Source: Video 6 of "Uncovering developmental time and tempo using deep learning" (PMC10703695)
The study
The authors film many zebrafish embryos through the first day of development and train a neural network (a Twin Network) to score how similar two embryo images are. They test whether such scores can be used to stage embryos and to measure differences between individuals.

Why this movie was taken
It is a close-up of one untreated wild-type zebrafish embryo from a batch of siblings filmed together, to be looked at as an individual example when considering variability between siblings. Single panel, greyscale; no fluorescent marker or colour code is described for this movie. The paper's general method is a screening microscope with a 2x objective at about 28 °C, with intervals of 2.0 to 8.3 min; the exact interval here is not stated, and some frames in the file are repeats. The printed clock, in hours:minutes post-fertilization (hpf), runs from 01:30 to 25:26. Scale bar 500 µm.

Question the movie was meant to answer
How does the appearance of this one untreated embryo change over about 24 h, and when do the changes happen?

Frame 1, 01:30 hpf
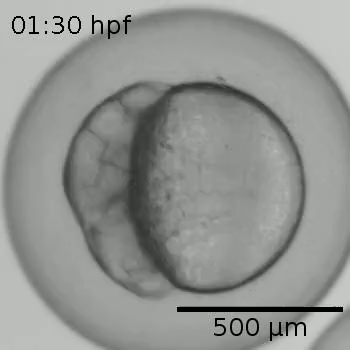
This is a single zebrafish embryo inside its chorion, lying on its side in fluid-filled perivitelline space, with a disc of blastomeres at the animal pole on one large yolk cell. The yolk feeds the embryo, but it is also a working part of it: in zebrafish the marginal blastomeres stay open to the yolk cytoplasm at these early stages, and the yolk later helps to pattern and spread the blastoderm.

The embryo is now in cleavage. The blastomeres are large, roughly 100 µm across, and sharp furrows partition the cap, while the yolk remains whole because division is confined to the cytoplasm above it. The cell size and the clock fit about the 16-cell stage, although overlapping cells prevent an exact count. From other work, these divisions come about every 15 minutes, nearly synchronously and without growth, run by maternal proteins and mRNAs while the embryo's own genome is almost silent. Each round should therefore halve cell volume.

With no label, contrast comes from cell boundaries and the refractile yolk. The movie will show when this untreated embryo passes from cleavage through gastrulation to a segmented, moving body, giving one individual's timetable to set against its siblings.

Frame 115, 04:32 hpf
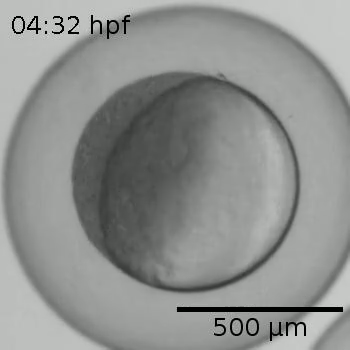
The embryo has passed from cleavage to early epiboly: it first subdivided its cytoplasm into small cells, then began spreading them over the yolk. The large blastomeres gave way to a coarse mosaic by about 02:00 and a fine-grained mound by about 03:00, as expected from repeated division without growth. The cap darkened, probably because many more cell boundaries scatter light.

From about 03:30 the cell-yolk interface bulged into the blastoderm, most clearly between 04:03 and 04:32, while the cap thinned from roughly 200 to 90 µm and its margin moved vegetally. A slight tilt of the embryo probably exaggerates this overlap. The whole embryo is now nearly spherical, fitting dome to about 30% epiboly.

In other zebrafish work, zygotic transcription rises near 3 hpf, as cycles lengthen and desynchronise; marginal cells fuse with the yolk to form the yolk syncytial layer. Surface-layer expansion, softening of the deep-cell tissue and radial intercalation then drive doming. None of these is resolved here.

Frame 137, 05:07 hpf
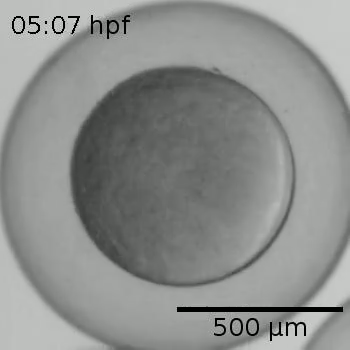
The blastoderm is continuing epiboly, going from a thick cap to a thin sheet over the yolk. The band of cells over the animal side of the yolk narrowed from about 90 µm at 04:32 to roughly 50 µm at 04:48. By about 05:00 its inner boundary could no longer be separated from the embryo's outline. Over the same half hour, darker, mottled tissue extended across most of the visible yolk, fastest before 04:54, leaving a clear vegetal crescent.

This advance probably overstates the spreading: the margin at the embryo's lower edge barely moved, so the embryo is probably also tilting, which would bring more blastoderm over the yolk in projection. By the clock, 30–50% epiboly is expected, but the true coverage cannot be measured from this angle.

In other zebrafish work, deep cells intercalate radially, thinning and widening the sheet, while the enveloping layer and yolk syncytial layer spread with it. Neither a germ ring nor a shield is recognisable, so the movie does not yet show that gastrulation has begun.

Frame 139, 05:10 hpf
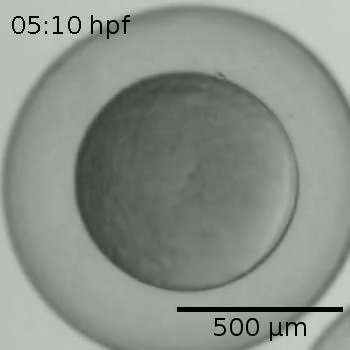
The embryo is still in epiboly, with no measurable progress in these three minutes. The chorion and embryo moved together by about 15 µm, so the whole egg was displaced; this was not cell movement. The embryo kept its round outline and its diameter of about 670 µm, and the thin blastoderm still grades into a clear vegetal crescent. The crescent is slightly duller and the mottling over the yolk has changed, but a small roll or focus change would do the same, so neither shows that the margin advanced.

The lack of visible change fits the speed of the process. In other zebrafish work, the margin moves only a few micrometres in three minutes, and epiboly pauses near 50% at about this age as the germ ring forms. This interval is too short to show whether this embryo has reached that pause, and there is still no recognisable germ ring or shield.

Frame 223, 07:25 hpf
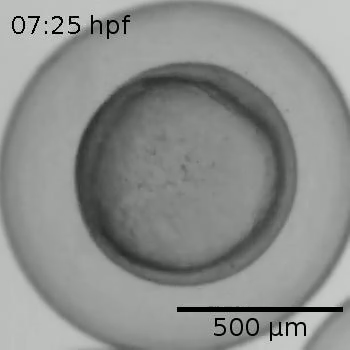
The embryo has entered gastrulation: marginal tissue has thickened into a germ ring, and one sector has probably become the embryonic shield, the future dorsal side. A dark arc appeared on one side by 05:33, strengthened by 05:55, nearly encircled the yolk by 06:18 and was complete by about 07:02. The clear vegetal crescent vanished meanwhile, supporting the suspected roll toward a polar view. The arc's spread may therefore partly reflect tilt and should not be read as internalisation starting on one side.

The upper-right sector stands out from 06:18–06:40: its rim flattens the yolk outline and is now about 80 µm thick, against roughly 50 µm at the lower edge. In other zebrafish work, Nodal signalling drives marginal mesendoderm to internalise, and convergence gathers cells dorsally, building the shield at about 6 hpf. Single cells and their movements are unresolved here. Epiboly probably continues, but its extent cannot be measured in this view.

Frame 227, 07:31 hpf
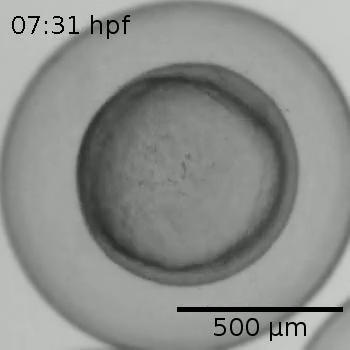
The embryo is still in gastrulation, and six minutes brought little change. The thick rim on the presumed shield side stays about 80 µm wide and still flattens the yolk beneath it, so this asymmetry persists, which supports a dorsal thickening without proving it. The embryo's diameter is unchanged at about 665 µm, and the whole egg shifted briefly and returned.

Opposite the thick rim, the inner dark band, distinct at 07:25, has progressively blurred into broad shading. Marginal cells may be spreading or moving there, but a slight tilt would do the same; the dark specks over the yolk keep nearly their positions, arguing against a large roll. Part of the dark ring is probably refraction where yolk meets blastoderm, so its completion by 07:02 should not be taken alone as closure of the germ ring.

In other zebrafish embryos at this age, internalisation, convergence and epiboly run together. Cell movements over six minutes would be too small to resolve here.

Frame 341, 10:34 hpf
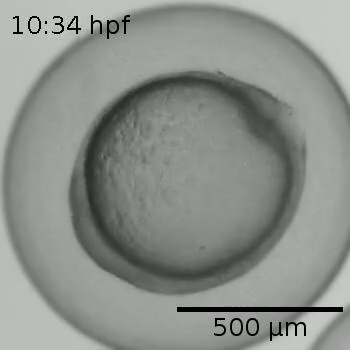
The embryo has finished, or nearly finished, gastrulation and is building a body axis. It stayed round from 07:31 to 09:33. The thick rim sector thinned gradually over the first hour, from about 75 to 47 µm by 08:32, and by 09:04 most of the rim was about 40 µm or less. Fine marks on the embryo's face kept their places relative to the chorion to within about 15 µm during that hour, so a large roll does not explain the loss. A shield spreading as its cells extend along the axis would, although single cells are unresolved.

A darker patch then appeared on the face of the yolk by 09:55 and lay at the edge by 10:02, where the rim bulges outward and indents the yolk. The opposite side thickened over the same minutes into a broad cap, now about 70–80 µm thick. The embryo is about 10% longer between them. These are probably the tail bud and head rudiment, with the axis along the thicker rim connecting them, though I cannot yet say which end is which. The patch's shift suggests that a roll brought one end into profile, making its appearance look more sudden than it was.

In other zebrafish work, epiboly closes over the yolk near 10 hpf, while convergence and extension, guided partly by non-canonical Wnt signalling, narrow and lengthen the dorsal tissue. Closure itself is not clearly visible here, nor are somites. The clock fits bud stage or the earliest somites.

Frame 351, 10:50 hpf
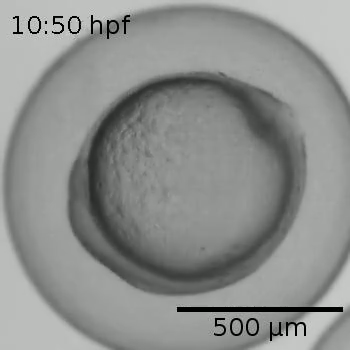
The embryo is still shaping its body axis, and the broad cap at one end is becoming a more distinct rudiment. Over 16 minutes its free end thickened from about 50 to 65 µm, mostly by pressing into the yolk, and now ends in a sharp shoulder against the thin tissue beyond. The change built steadily, and a shallow dip deepened in the outline between this end and the thicker axis beside it. The opposite, yolk-indenting end barely changed.

This contrast favours the broad cap as the head and the indenting end as the tail bud, but only tentatively. In other zebrafish embryos at about this age, converging neural plate cells thicken into the brain rudiment, and prechordal mesoderm gathers beneath its front as the polster. Either could build this bulge; single cells are unresolved. The mottling over the yolk also shifted, so a slight roll may contribute. No somite boundaries are visible yet.

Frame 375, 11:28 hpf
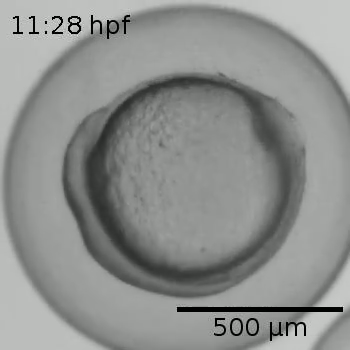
The embryo is lengthening its body axis around the yolk and raising a distinct head rudiment. The head's free end advanced fairly steadily along the yolk by about 150 µm, while its rounded front became a raised lobe with a steep step down to the thin tissue ahead. The dip behind it deepened and travelled with it, so the lobe moved largely as a unit. The presumed tail bud shifted the same way by only about 40 µm, so a small turn of the embryo explains only part of the head's advance.

The head-to-tail arc has probably lengthened by roughly 20°, although a roll, hinted at by shifting mottling, could exaggerate this. This strengthens the head–tail assignment. In other zebrafish embryos, convergence and extension lengthen the axis at this stage, while neural plate cells gather into a solid neural keel and the polster stays ahead of the brain. Somites are expected by now, but no boundaries are resolved.

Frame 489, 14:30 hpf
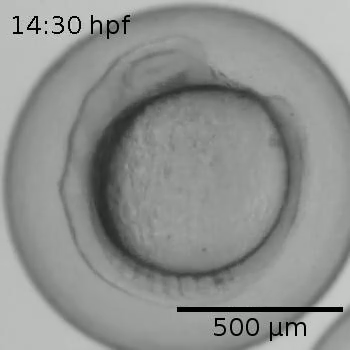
The embryo is now segmenting its trunk and shaping its brain. Faint marks along the trunk from about 12:15 resolve into a row of blocks by about 12:42, with sharp transverse boundaries by 13:30. Their regular spacing, a few tens of micrometres, fits somites. In the head, the hind end of an elongated contour shows by about 13:10; the contour emerges more fully from 13:30 and is distinct by 13:58, about 160 µm long. It is probably an optic vesicle, which settles the earlier head–tail assignment.

The head lobe rose and advanced toward the tail bud steadily, including between 12:29 and 13:01, at roughly the pace it had kept before 11:28. The yolk's surface texture moved by only a few tens of micrometres over the 40 minutes from 12:29, so growth and extension of the head probably explain most of its rise, with at most a small roll. The tail-side indentation shallowed gradually over the same period. The somites' first visibility is still not their onset, because earlier ones may have been out of focus or out of profile.

In other zebrafish embryos, somites form from about 10.3 hpf, roughly every 30 minutes, paced by oscillating Notch-pathway genes; optic vesicles evaginate as forebrain cells move outward. By the clock, about 10 somites are expected, but only some can be seen. No muscle twitching or distinct Kupffer's vesicle is resolved.

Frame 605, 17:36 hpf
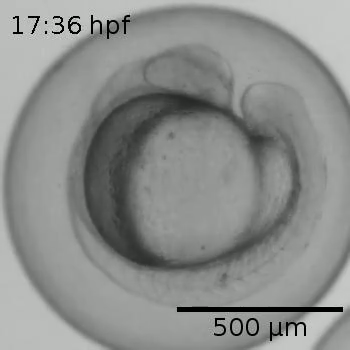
The embryo is now extending its tail and moulding the yolk beneath it. The tail bud formed a small rounded knob by 15:34, enlarged through 16:32, then rose as a free lobe about 160 µm long, with a cleft deepening beneath it by 17:04. By 17:36 a crease sets off a narrower yolk region below the tail, probably the early yolk extension. In other zebrafish, tail eversion and yolk extension begin near 16 hpf. Tracking there suggests that most tail-bud cells are already committed to spinal cord or to mesoderm and multiply little; cells of the late neuromesodermal lineage contribute mainly to the caudal-most tail (PMC6240315). The lobe's lengthening is therefore not evidence of a self-renewing stem-cell pool.

The eye rudiment changed from a narrow slit-like contour to a broader, rounded one, consistent with an optic vesicle bending into a cup; no lens is distinguishable. Transverse somite boundaries persist along the trunk, but their faintness prevents a count.

The hindbrain-side tissue looks thinner, from about 90 to 55 µm, while shading spread steadily over the adjoining yolk. A slow roll probably explains much of this, so it is not evidence of tissue loss.

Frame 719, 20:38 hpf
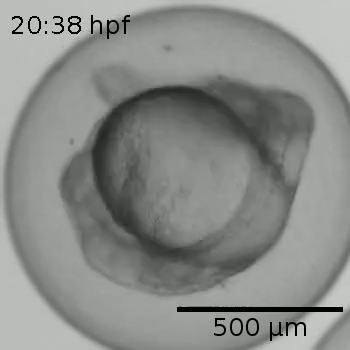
The embryo has begun moving under its own muscle power after a phase of steady tail growth. Until 19:06 it kept nearly the same side view: the tail reached and overlapped the head by 18:37, and transverse somite boundaries sharpened along the posterior trunk. The yolk extension became a distinct round-ended lobe, with a clear cleft opening between it and the tail. A small roll followed by 19:18.

From 19:38 the tail changes posture while the head stays in place. It is bent at 19:38 and 19:41, back at 19:44, bent at 19:47 and 19:50, back at 19:54, bent at 19:57 and back at 20:00. Such repeated, reversible bending of one body region is not growth or a passive roll; contraction of trunk and tail muscle is the likely cause, although each contraction falls between samples. By 20:06 the whole body turned as well, and it has taken several postures since, inside a chorion that stayed in place. In other zebrafish embryos, coiling starts near 17 hpf and peaks around 19 hpf (PMC10293418), as gap-junction-coupled spinal neurons activate newly differentiated axial muscle without needing the brain.

From about 20:16 to 20:32 the head could be seen from the side, with an inner contour in the eye that is probably the early lens. At 20:38 the view is oblique: judged against 20:35, the head is probably the rounded mass along one flank of the yolk, with the tail folded on the other. The irregular outline and darker tissue reflect overlapping body parts, not sudden growth or pigment.

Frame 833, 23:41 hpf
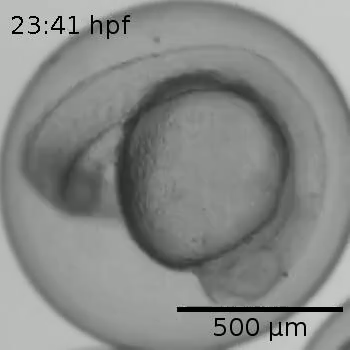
The embryo is now moving itself almost continuously while its head and tail take on late-segmentation form. Its posture changed between samples only about three minutes apart throughout this interval, inside a nearly stationary chorion. It also kept coming back to the same places: nearly the same pose recurs at 20:51, 20:58, 21:07 and 21:39, with quite different poses between, so a matching pose is a return and not a rest. This supports muscle-driven coiling within a chorion that may offer only a few stable positions, though the sampling misses individual contractions and cannot give their rate.

At 23:41 the head lies below the yolk, the trunk arches over it, and the tail folds back sharply. The tail had spread smoothly along the chorion at 21:20, 22:37 and 23:22, so the fold is one of several changing postures.

Whenever the head lies in side view, as at 21:07, a ring inside the eye marks a probable lens in the optic cup, and constrictions divide the brain, probably including the midbrain–hindbrain boundary. In other zebrafish embryos, touch responses are present by about 21 hpf, and spontaneous coils still come about five times a minute at 24 hpf (PMC3917250). Eye pigment, heartbeat and blood flow are not resolved here.

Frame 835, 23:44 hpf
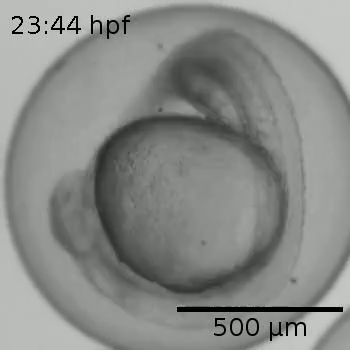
The embryo is still moving itself within the chorion, and this short interval shows it clearly. In three minutes its head went from below the yolk to the opposite flank, and the folded tail swung from beside the yolk to above it. Both travelled the same way round, by roughly 90–110°. A speck on the chorion shifted only about 35 µm, so the embryo turned relative to its shell. Growth could not do this so quickly; muscle contraction is the likely cause, although one strong coil cannot be distinguished from several smaller ones.

The probable lens ring is no longer distinct and the head looks narrower, so the body probably also rolled about its long axis; this is not a change in the eye. The tail is sharply folded in both positions, but it had lain in a smooth arc at 23:22, so confinement by the chorion alone does not explain the fold. In other zebrafish embryos, individual coils last about a second, driven by spinal circuits, so the bends themselves fall between frames.

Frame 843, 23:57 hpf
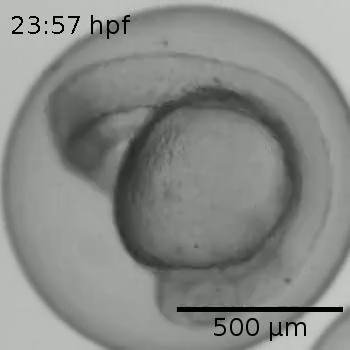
The embryo is actively repositioning and rebending its body, with a new posture at each sampled time over 13 minutes. The tail was folded at 23:44, swept round the yolk in a smooth arc at 23:47, folded again by 23:50, opened out at 23:54, and is bent sharply once more at 23:57. The head moved from the flank to the opposite upper side, back across, and then below the yolk, while the chorion stayed nearly still. Such reversible bending fits repeated muscle contraction better than growth or passive drift. The chorion may still shape or briefly hold the fold.

The head-to-tail curve keeps the same handedness throughout, so the embryo mostly wheels around with the same flank toward us, plus some rolling. The eye's lens ring returned at 23:50 and 23:54, confirming that its loss was a matter of view. In other zebrafish embryos, spinal circuits drive alternating coils, about five a minute at 24 hpf (PMC3917250), so many could pass between two samples; their rate and side remain unresolved here.

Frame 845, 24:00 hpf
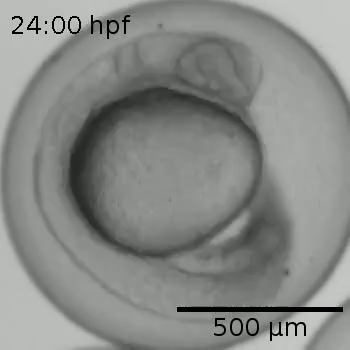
The embryo is still turning itself inside the chorion, and in three minutes it wheeled by about half a turn. The head went from below the yolk to above it, while the folded tail crossed to the opposite flank. Specks on the chorion moved only about 25–50 µm, so the body rotated against its shell. Trunk muscle contraction pushing against the chorion is the probable cause, but a half-turn hides its direction and could combine several coils.

The head-to-tail curve keeps its handedness, so the embryo did not flip over. The tail is sharply folded at both ends of the turn, so limited space may help hold the fold between the active straightenings seen earlier.

The head now lies in clear side view, showing the lens ring within the optic cup and two boundaries farther back, probably around the midbrain–hindbrain region. Retinal pigment typically starts near 24 hpf in other zebrafish, but none is distinguishable in this eye.

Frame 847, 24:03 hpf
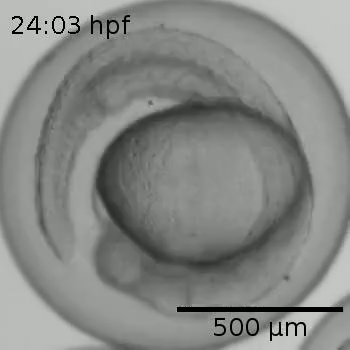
The embryo has turned itself by roughly another half-turn inside the chorion and unbent its tail. Its head went from above the yolk to the opposite lower side, while specks on the chorion moved by less than about 20 µm, so trunk muscle contraction again best explains the motion. The head-to-tail curve keeps its handedness, but the direction of travel and the number of coils remain hidden between samples.

The tail, sharply folded at 24:00, now sweeps in a smooth arc with its tip close to the head. A clear fluid gap separates it from the yolk, and the pale lobe along its inner side is probably the yolk extension. The chorion therefore has room for the straightened tail, which further weakens confinement as the main cause of the fold.

The yolk looks longer and more pointed, perhaps deformed by the bending body, though a roll would do the same. The head looks narrower and the eye bulges from its edge, so the body has probably rolled somewhat; this is not growth.

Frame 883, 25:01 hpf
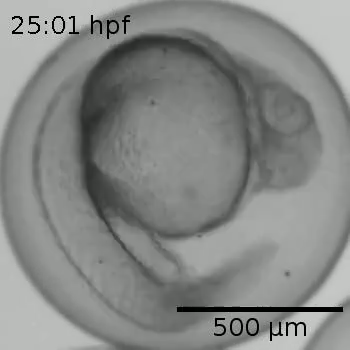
The embryo is still coiling, with a new posture at almost every sample over this hour. At 24:03 and 24:13 it held almost the same posture, but this was a return and not a rest: at 24:06 the head lay on the opposite side with the tail folded across the yolk, and at 24:10 the body had swung round again. From 24:16 to 25:01 the head went to several sides of the yolk with no steady direction of travel, which favours repeated muscle contractions over drift. The chorion's speck shifted only about 15 µm overall, and the body's handedness held wherever it could be traced. In other zebrafish embryos, wild-type siblings still make about five spontaneous coils a minute at 24 hpf (PMC3917250), so many probably fall between two samples here.

The yolk lost its pointed shape within minutes of 24:03 and regained it at 24:13, so that was reversible deformation or viewpoint, not growth. By 25:01 the tail is bent again, its tip blurred and probably out of focus, with the yolk extension lying beside it. The eye again shows its lens ring but no distinguishable pigment; sparse early pigment could be missed at this resolution.

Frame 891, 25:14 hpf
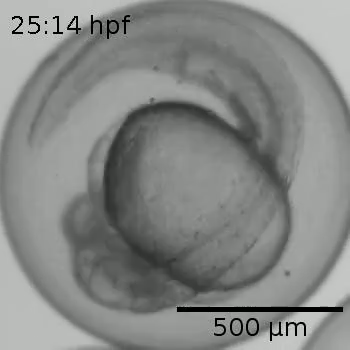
The embryo is moving vigorously, taking a different posture at every three-minute sample. Its tail, bent at 25:01, lay folded across the yolk at 25:04, swept out in a smooth arc by 25:07 and spread along the chorion again by 25:14; the 25:10 view is too oblique to trace. The chorion's specks ended almost where they began, so trunk muscle contraction against the shell remains the best cause. This is the same pattern as in the hour before, with no pause at this sampling.

The embryo has also rolled about its long axis. The front trunk now crosses the face of the yolk as parallel lines, and both eyes probably bulge from the head, while the tail stays in side view, so the body is twisted. Head-to-tail handedness is kept. The tail is seen beyond the end of the yolk extension for about 500 µm, mostly revealed by unfolding rather than new growth. The dark patch in the head is probably overlapping tissue, not pigment.

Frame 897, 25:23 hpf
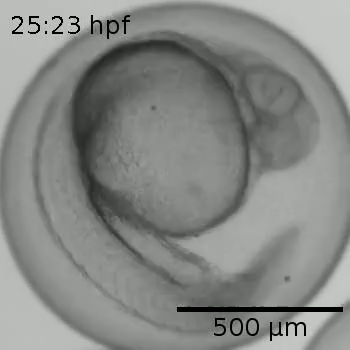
The embryo is still coiling and turning inside its chorion. Between 25:14 and 25:17 it moved modestly: the tail drew in from the chorion to overlap the head, and the trunk rolled off the face of the yolk. At 25:20 the body is blurred while specks on the chorion stay sharp, so it was either moving during the exposure or out of focus. By 25:23 the head had crossed to the opposite side, roughly a half-turn since 25:17, while those specks had shifted only about 15–25 µm since 25:14. Trunk muscle contraction remains the likely cause, and head-to-tail handedness is again unchanged.

The trunk and yolk extension now lie in side view, with faint chevron-like somite boundaries; the tail tip bends away, blurred. The earlier dark head patch is gone, supporting overlap rather than pigment. The head shows two rounded compartments, but this oblique view leaves eye and brain hard to separate. In other zebrafish embryos, retinal pigment begins near this age; none is distinguishable here.

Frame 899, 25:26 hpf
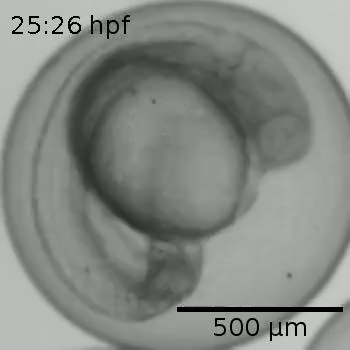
The embryo has sharply flexed its tail with little turning of the whole body, a more local movement than the recent half-turns. The head stays on the same flank of the yolk, while the tail, whose blurred end reached out into the fluid at 25:23, now doubles back against or across the yolk. Chorion specks moved only about 10–20 µm. Contraction of posterior trunk and tail muscle is the likely cause, though the bend itself fell between samples.

The trunk now overlaps the yolk edge as a broad dark band, the yolk extension is less distinct and a rounded eye shows near the front of the head, so the body also rolled somewhat. A pale bulge on the yolk below the head could be the pericardial region or the tail tip emerging from behind the yolk. No heartbeat or eye pigment can be distinguished.

The movie ends with this embryo unhatched and still active. From about 20 hpf, its changing posture alters its appearance between samples more than growth does, so image differences between siblings at these ages need not mean different developmental ages.

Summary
The embryo builds its body on a yolk cell it does not cleave. At 01:30 large blastomeres sat on the yolk; by about 03:00 division had made them a fine-grained mound. From about 03:30 the yolk bulged into the thinning blastoderm, which spread vegetally by epiboly. A thickened margin appeared between 05:33 and 07:02, consistent with gastrulation. By 10:34 head and tail rudiments had thickened, and the axis lengthened steadily around the yolk. Somite blocks could be made out by about 12:42 and a probable optic vesicle by 13:30–13:58. The tail bud rose free by 17:04, and the yolk extension followed.

From 19:38 the tail bent and returned repeatedly while the head stayed still, and from 20:06 the whole embryo changed posture at almost every sample inside a nearly still chorion, probably by muscle-driven coiling. A lens could be made out in the eye from about 20:20. In other zebrafish work, maternal products run cleavage, cell intercalation and convergence reshape the tissue, an oscillating gene network paces somites, and spinal circuits drive coiling. None of these mechanisms is resolved here. The embryo ends unhatched and active.

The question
The movie answers this partly. The order of changes is clear: cleavage (01:30), epiboly (04:32), a thickened margin (07:31), an axis (10:34), somites and eye (12:42–14:30), a free tail (17:04), tail movements (19:38) and a body that turns itself (20:06 onward). The timing is less certain, because rolling hid or revealed structures. The margin's position, completion of epiboly, the first somite and the first contraction itself were not seen, so most times say when a feature became visible, not when it began. After about 20 hpf, posture changes dominate appearance: 23:57–24:03 shows near half-turns within three minutes. One embryo cannot show how siblings vary, but it shows that appearance can differ without a difference in age. In the batch movie (Supplementary Video 4), large posture changes set in at about 18.6–20.8 hpf in the 15 normal siblings, with a median near 20 hpf, so this embryo is typical.

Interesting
1. The head-to-tail curve keeps the same handedness at 17:36, 24:00 and 25:26, despite repeated turning. The yolk's weight or the chorion's confinement may keep one flank facing us. Five siblings whose curve could be read at both 18 and 24 hpf kept theirs too, two in one sense and three in the other, which argues against a built-in left–right preference. Flips between samples could be missed and the cause is a guess. Compare many siblings with and without chorions, filmed continuously.

2. The embryo repeatedly returns to the same few poses, for example at 20:51, 20:58, 21:07 and 21:39, and at 24:03 and 24:13, with quite different ones between. The egg-shaped body may fit a round chorion in only a few stable ways, or the coils may be stereotyped. Its steady activity after 24 hpf is not unusual: its siblings also changed posture at nearly every sample, and about five coils a minute are reported at 24 hpf (PMC3917250). Film at several frames per second under infrared light, with anaesthetised controls.

3. One margin sector thinned gradually from about 75 µm at 07:31 to 47 µm at 08:32, while marks on the embryo's face hardly moved relative to the chorion. This favours a shield dispersing as its cells extend along the axis over a simple roll, but no cell is resolved. Image a goosecoid reporter with light-sheet microscopy in held embryos.

